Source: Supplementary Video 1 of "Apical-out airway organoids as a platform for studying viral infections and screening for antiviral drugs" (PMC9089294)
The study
The authors expand primary human bronchial epithelial cells from healthy, non-smoking donors in flat culture, gather them into small aggregates in microwells (as standard 100 cells per microwell) without any extracellular matrix, and move the aggregates into suspension in plates treated against adhesion. They differentiate there, for 15 days in total. The authors then test the resulting organoids as a model for respiratory virus infection and antiviral drugs.

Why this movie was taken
It is part of the basic description of the differentiated organoids, before any virus or drug is used. It is a single-panel, greyscale transmitted-light view of a live organoid in medium, with no stain or fluorescent marker. The organoid is the large rounded body; the smaller objects around it are not labelled. The organoid is probably at about day 15; the exact age, donor and passage are not stated for this movie. There are 60 frames; the frame interval and total duration are not given. Scale bar 50 µm.

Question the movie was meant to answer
What does the surface of a live differentiated organoid look like, and is there any movement at the surface or of the organoid as a whole?

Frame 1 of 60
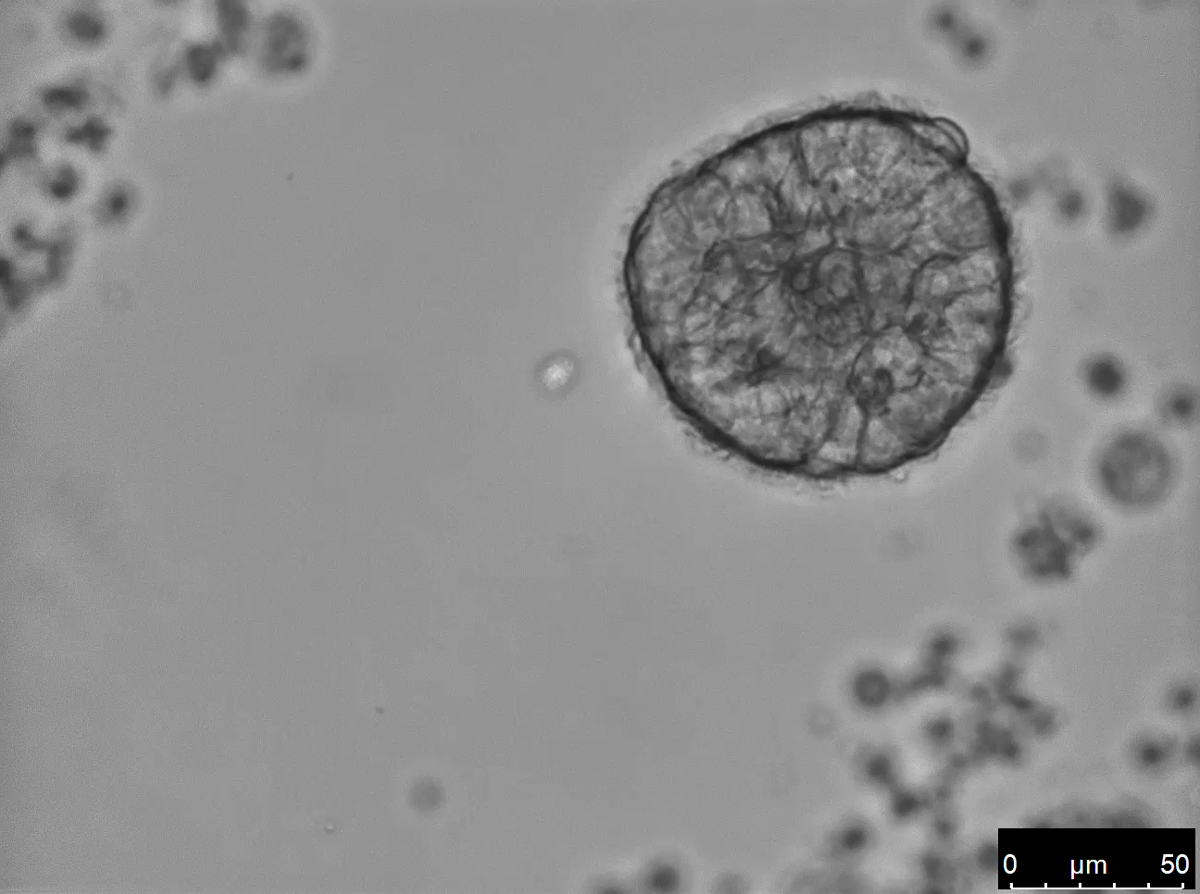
The organoid is a ball of human bronchial epithelium that has probably built itself with its apical, airway-facing side outward. In the airway, basal cells give rise to multiciliated and secretory cells. Each multiciliated cell carries a couple of hundred motile cilia about 6–7 µm long, which dynein motors bend many times a second to move mucus. Cells grown in suspension without matrix have no outside scaffold to anchor a basal side, and in other epithelia this favours apical-out polarity. That would expose cilia, and the apical surface that respiratory viruses meet, directly to the medium.

Here the epithelium forms a compact, nearly round body about 110 µm across. Cell borders run inward from a smooth, sharply refracting rim, and no large open lumen is evident, so the core is probably filled with cells. Fine hair-like projections a few micrometres long fringe much of the rim, the right length for cilia, though one still frame cannot separate motile cilia from microvilli or adherent mucus. One cell or membrane bleb bulges from the surface as a clear dome. The loose bodies nearby are probably shed or unincorporated cells and debris. The movie now tests whether the fringe beats, and whether that beating moves the organoid or its surroundings.

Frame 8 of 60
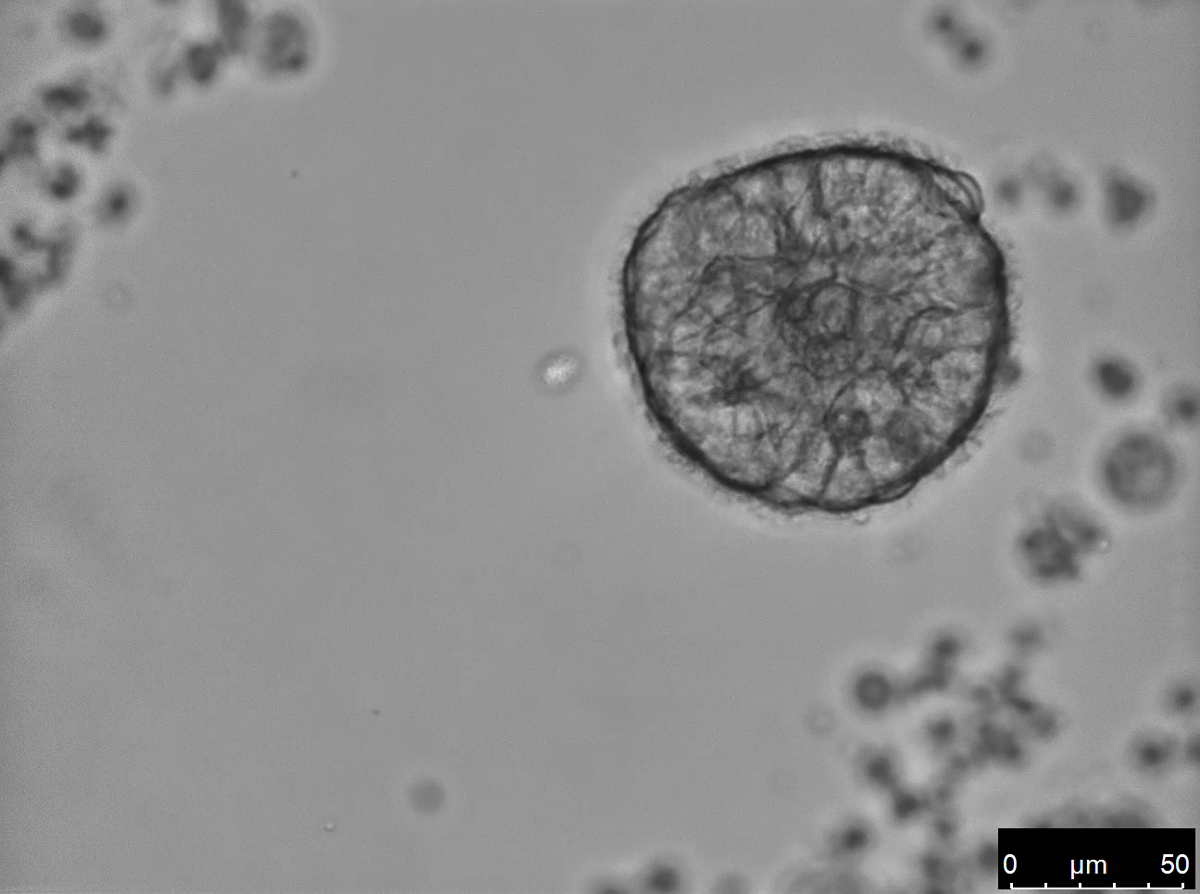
The organoid is now moving as one body, most likely driven by cilia beating on its outer surface. It slides about 10 µm and turns roughly 10° clockwise in small, steady steps, and the bleb and the dark internal cells are carried round with it. The epithelium keeps its outline, so this is not contraction or cell rearrangement. One blurred dark patch seen through the flank below the bleb does not turn with the cells. It is therefore probably a loose body lying above or below the ball, not a cell of the epithelium.

The distant cell clusters stay put, which rules out stage drift. A few loose bodies close to the organoid shift by only a few micrometres, as expected if it stirs the fluid beside it. At this scale viscosity stops motion almost at once, so continued travel needs continuous force. Unevenly distributed or imperfectly aligned cilia would give both net thrust and torque.

The fringe changes shape from frame to frame while the cells beneath it hardly change, supporting motile cilia, but individual strokes cannot be followed. A local current remains possible, particularly if the stationary bodies are resting on the plate.

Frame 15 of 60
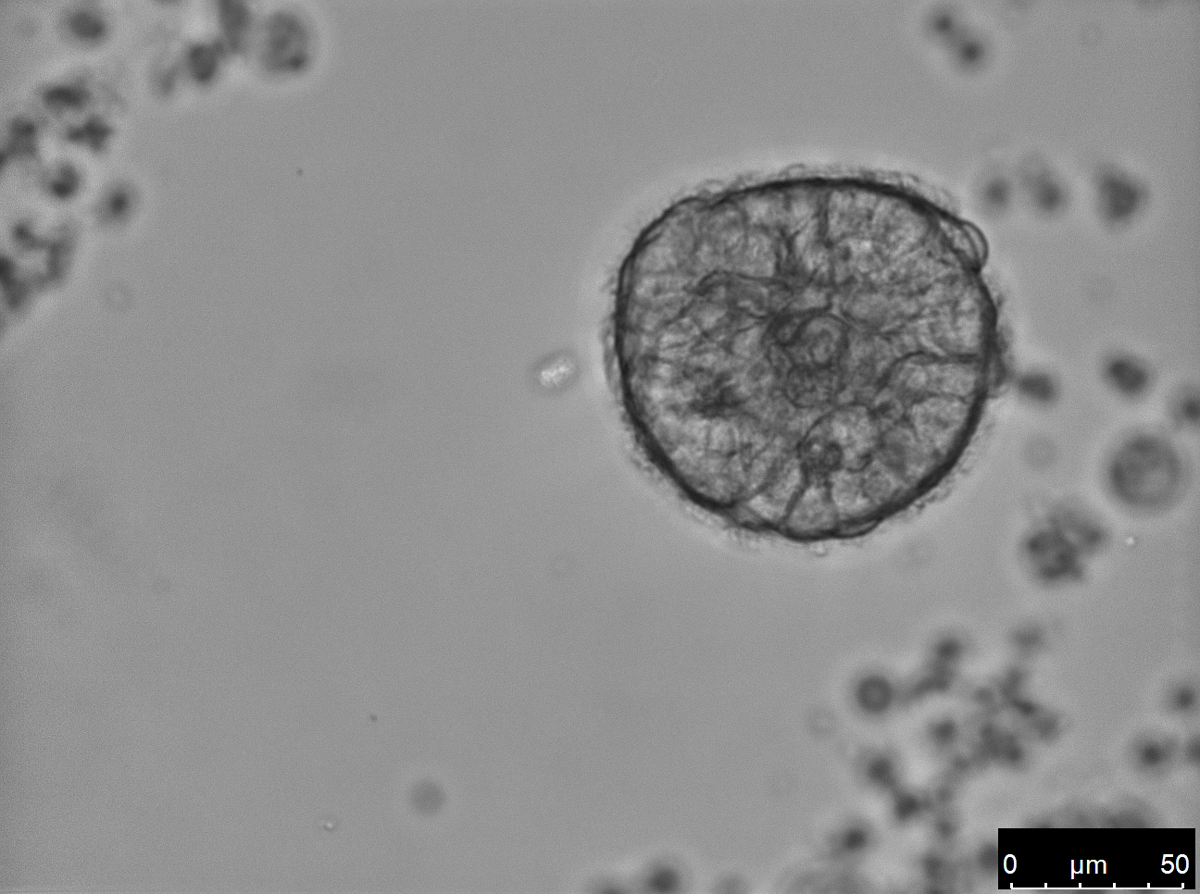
The organoid keeps swimming as a rigid ball, at nearly the same pace as before. It travels another 9 µm and turns a further 8° clockwise, with the bleb and the dark inner cell carried round together. This steadiness suggests the thrust and torque come from a stable arrangement of ciliated cells, probably with beat directions built into the epithelium. A border on the flank past the bleb sharpens, but the same cells stay in the optical section, so no clear tilt is needed. The blurred dark patch on the lower flank again lags behind the turning cells, as a loose body above or below the ball would.

The fluid evidence is now stronger. Beside the organoid, loose bodies near the bleb move a few micrometres inward, while those farther round the same flank move outward. A small particle moves about 8 µm, and a dark body emerges from against the rim, slipping against the rotation. Opposite movements so close together argue against one uniform current and fit local flow generated by cilia, although the organoid's own motion also displaces fluid. The fringe keeps changing shape, but beat frequency cannot be read.

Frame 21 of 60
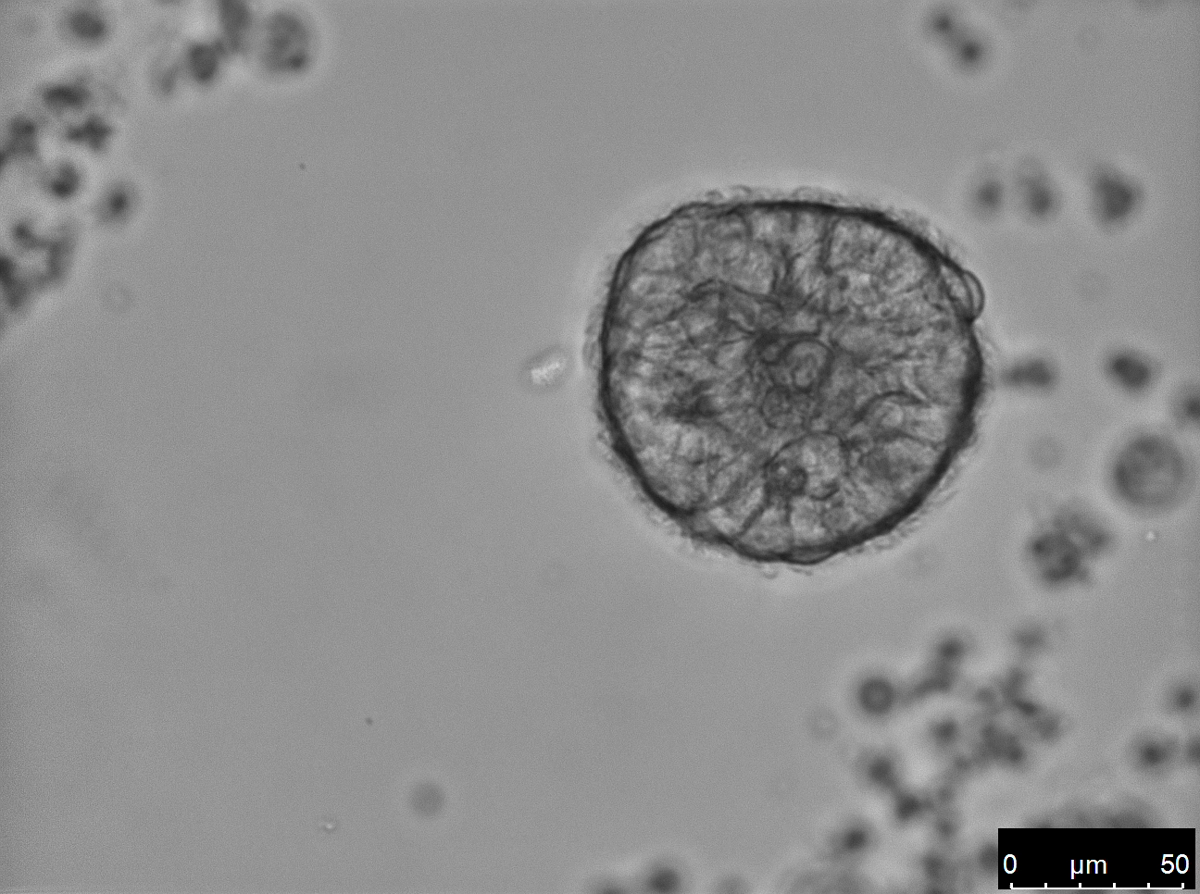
The ciliated epithelium keeps driving the organoid without visible slowing: the ball moves another 8 µm and turns about 9° clockwise over six frames, much the same rate per frame as before. The bleb, the dark inner cell and the radial cell borders turn together, so neighbouring cells are not sliding past one another. One border that had reached the rim beside the loose body fades, but the rest of the cell pattern is unchanged. A sustained roll out of plane would replace cells across the section, so a small wobble or overlapping debris is more likely.

The dark material against the rim in frame 15 now lies clear of it and did not turn with the epithelium. It was probably a loose body overlapping the edge, not a cell being shed.

The surrounding flow keeps its pattern: bodies near the bleb drift 1–3 µm toward the organoid, while a tiny particle farther round is carried about 6 µm outward. That persistence suggests the cilia, whose fringe still changes shape, keep a stable pumping direction.

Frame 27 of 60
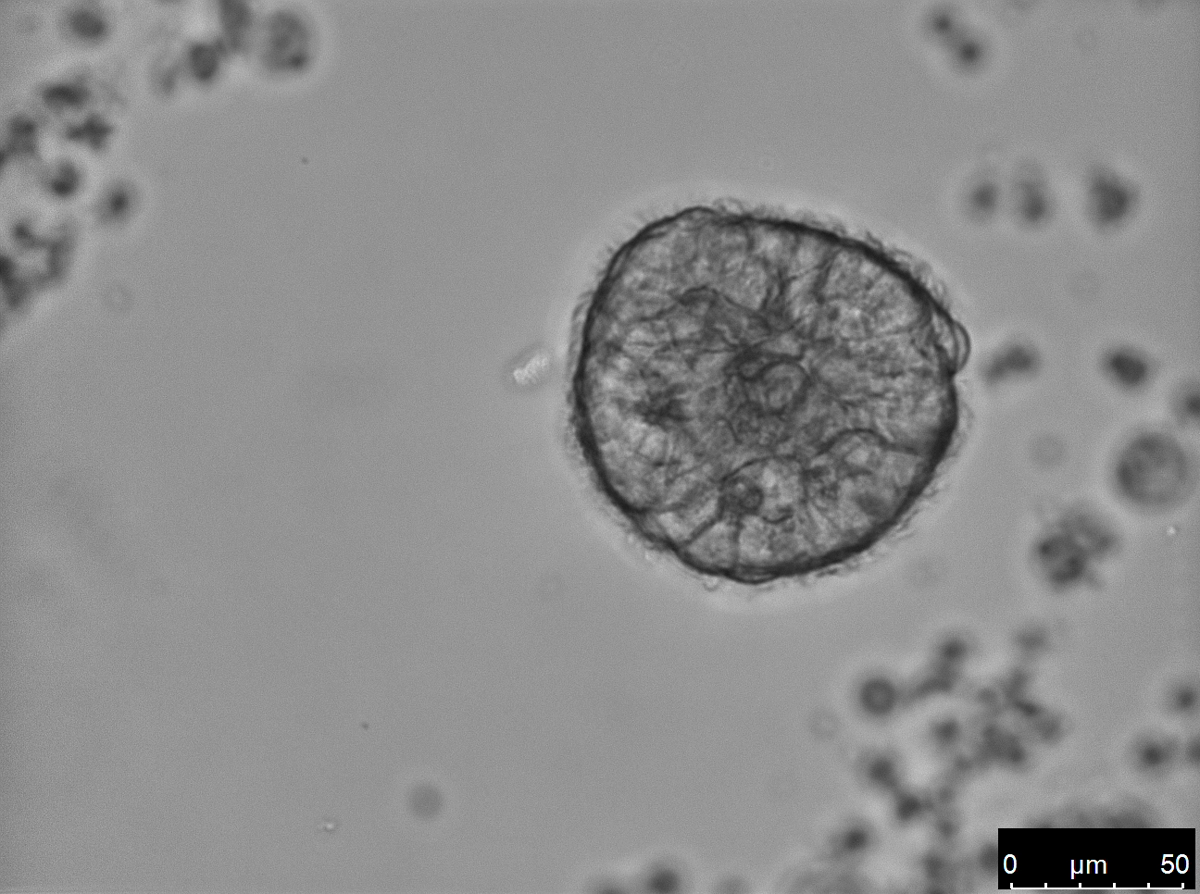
The ciliated epithelium keeps swimming steadily: the organoid travels about 9 µm and turns roughly 10° clockwise, with the bleb and dark inner cell sharing the rotation. The cell border on the flank past the bleb sharpens to the rim again, as at frame 15. It comes and goes at one site while the other cells stay in section, so the ball is spinning about a nearly upright axis and not rolling steadily.

The nearby fluid gives stronger evidence for ciliary drive. The small dark body just beyond the bleb follows the retreating organoid and also moves opposite to the epithelial surface turning past it, about 6 µm in all. A passively turning ball would tend to drag that body along with its surface. Cilia pushing fluid one way, and so turning the ball the other, would explain the opposed motion, although one body cannot map the flow. Brief dark material at the rim just past the bleb also slips against the turn.

On the leading side, a loose body advances about 5–6 µm and is barely overtaken, probably carried by fluid displaced ahead or loosely tethered by unseen mucus. Farther round, the tiny particle again moves outward about 6 µm, so the local flow persists.

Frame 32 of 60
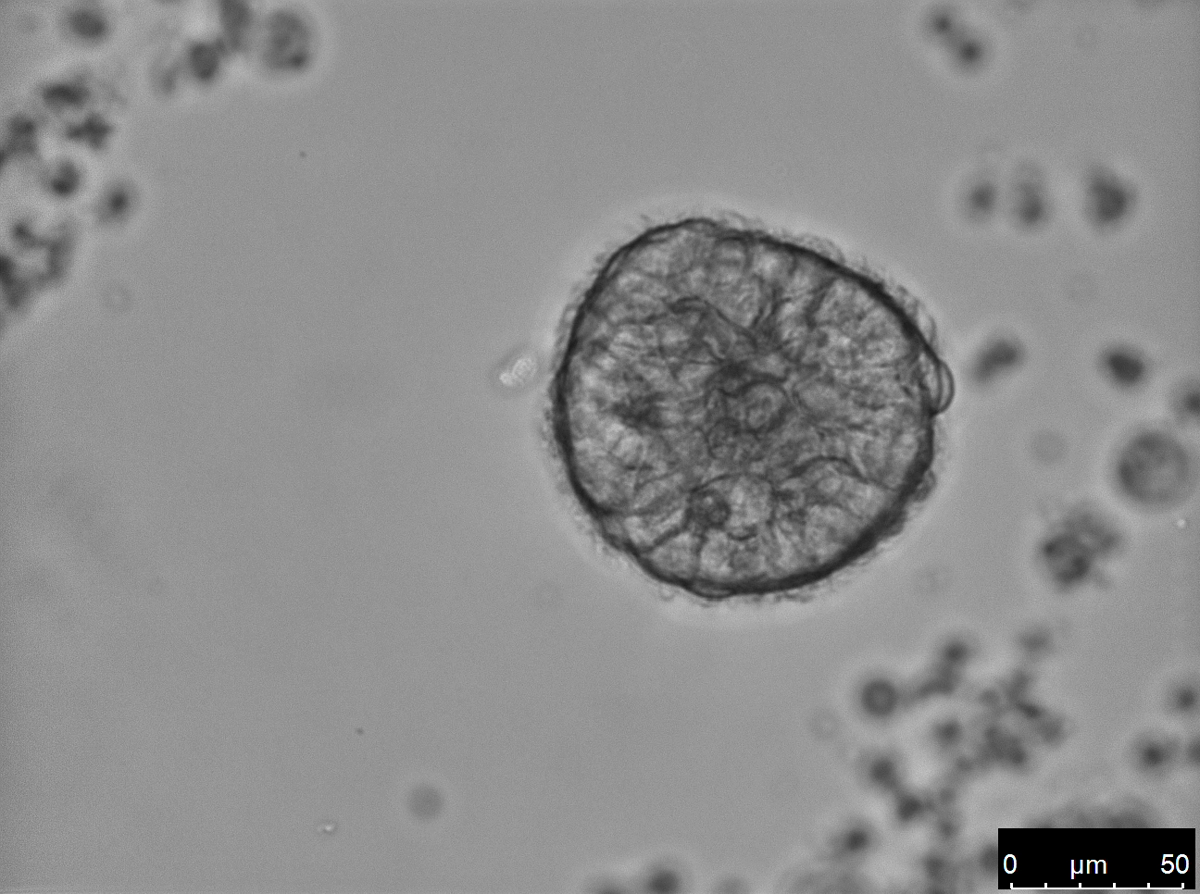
The ciliated epithelium is still propelling the organoid at about the same speed: it moves another 8 µm in five frames and turns roughly 7° clockwise. Translation has not slowed, and the slightly smaller turn per frame is within reading error. The bleb keeps the double contour it had before, and the cells inside stay in the same section, so the ball is not visibly rolling. Dark material thickens the rim on the flank past the bleb. It lies where the blurred loose body, seen through the organoid since the start, is reaching the edge.

Flow now shows well ahead of the organoid too. Two tiny specks, each over 100 µm from its centre, move about 2 µm on diverging paths, while the body behind the bleb is drawn about 5 µm inward and the tiny particle beyond it moves outward about 4 µm. A uniform current could not do this; fluid displaced by a swimming ball could, with the cilia as the likely motor.

The leading loose body advances about 4–5 µm, so the gap narrows to about 6 µm, roughly within cilium reach.

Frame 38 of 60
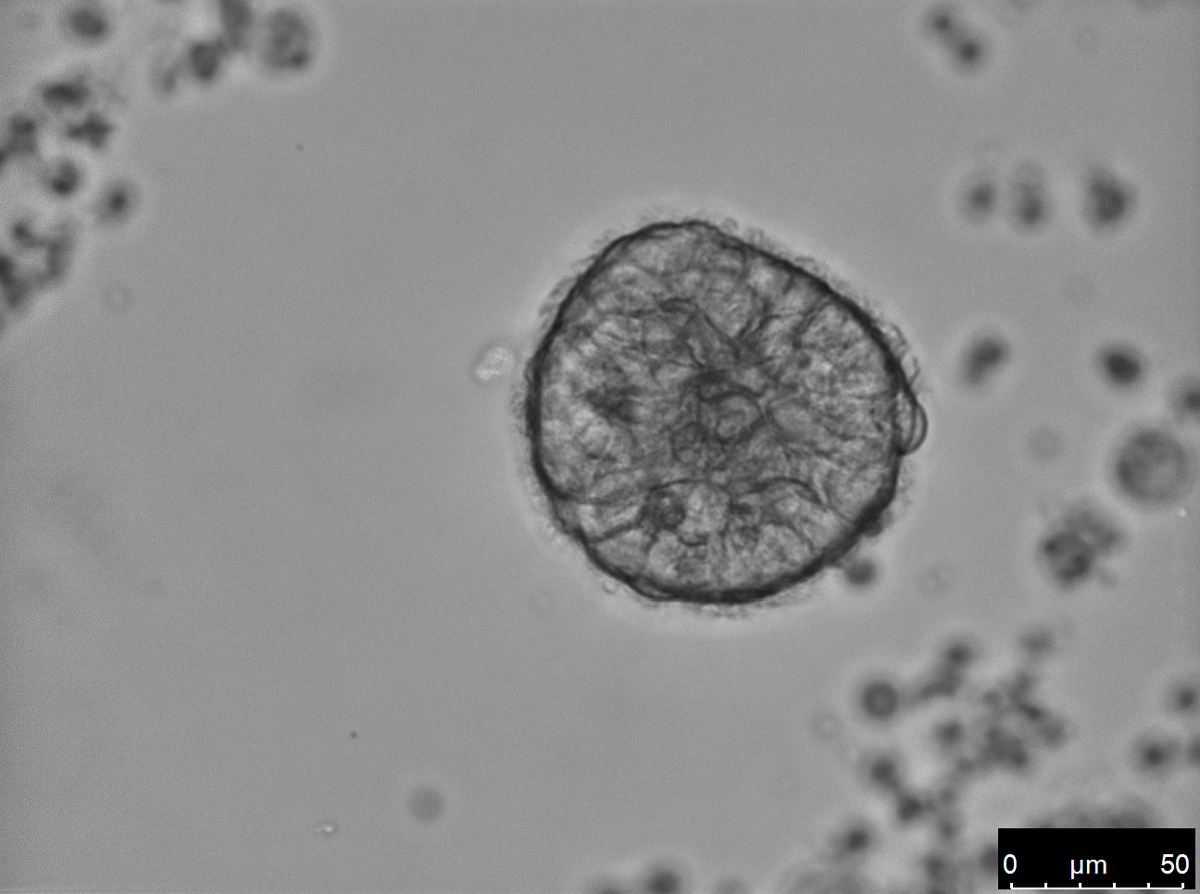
The ciliated epithelium keeps carrying the organoid, and a loose body that has lain above or below it since the start is now uncovered at its edge. On the flank past the bleb, blurred dark material meets the rim and emerges as a rounded body. It is not material sliding rapidly round the surface: the same dark patch could be seen through the cells earlier, drifting only 2–3 µm per frame, no faster than the surface beside it. As it clears the rim the surface turns beneath it by about 10°, so it is not attached. It then slows almost to a stop while the organoid moves off. It is therefore probably a loose cell or debris, and not a cell leaving the epithelium.

A smaller dark lump on the rim nearer the bleb also slips against the turn over several frames, so it too is probably loose. Both fit the frame 27 idea that fluid beside this flank moves opposite to the rotation.

Swimming remains steady, about 9 µm and 10° over six frames. The leading loose body now nearly keeps pace, advancing about 7 µm with a gap near 5 µm, so displaced fluid or an unseen mucus tether is probably carrying it.

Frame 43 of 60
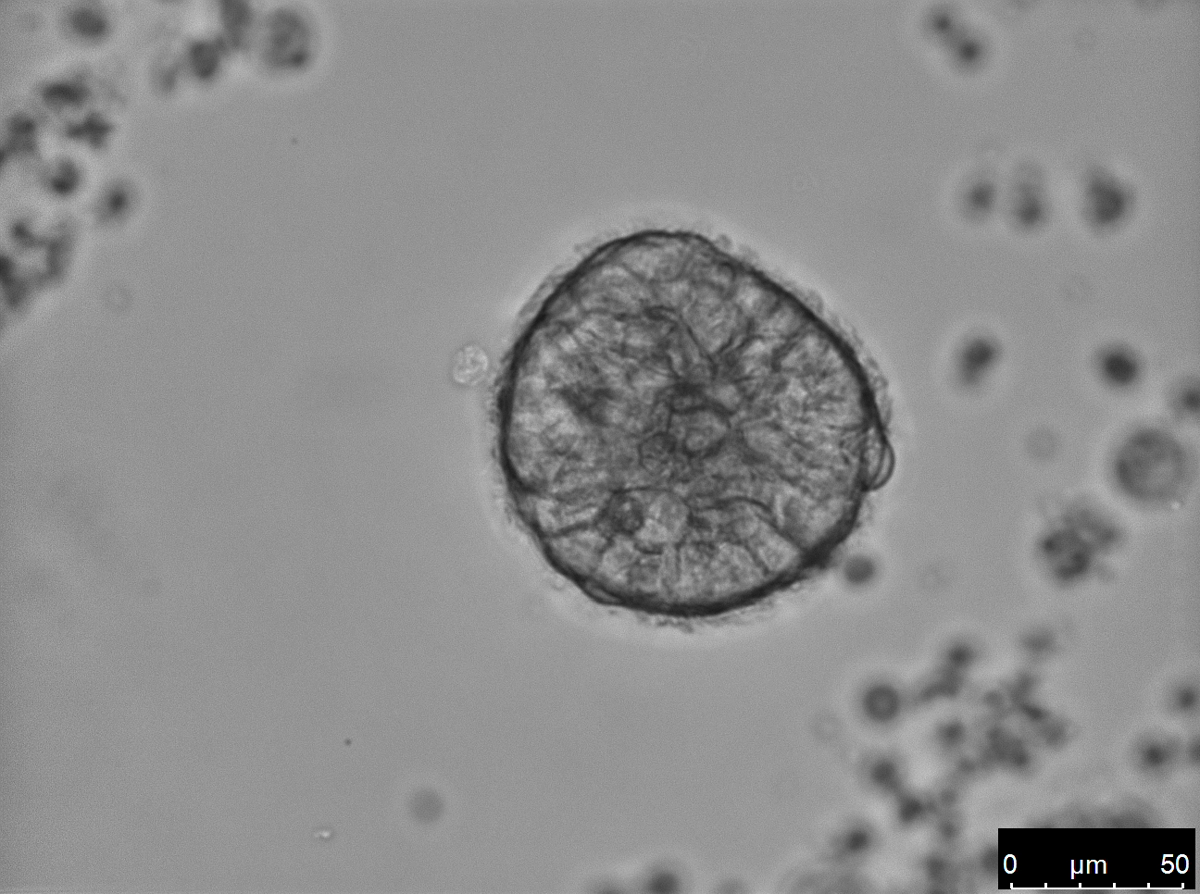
The ciliated epithelium keeps the organoid swimming, perhaps slightly faster: about 9 µm in five frames, with roughly 7° of clockwise turn. The bleb and the dark inner cell turn together, so the cells still move as one sheet. A radial border past the bleb sharpens again at the site where it did at frames 15 and 27, so this recurs and does not show a steady roll. Dark material at the rim there slips back against the turn, as loose debris would. The rounded body that separated earlier stays put, confirming that it is not attached to the epithelium.

The leading loose body now appears as a granular, round object about 10 µm across, probably a shed cell or mucus clump. It advances about 7 µm but swings round only about half as far as the organoid, which weakens the idea of a firm mucus tether and favours carriage by displaced fluid.

The two distant specks ahead move 2–3 µm and spread apart, while bodies behind drift slightly inward. That spread fits a self-propelled ball better than one dragged through fluid, although a nearby plate could bend the flow similarly.

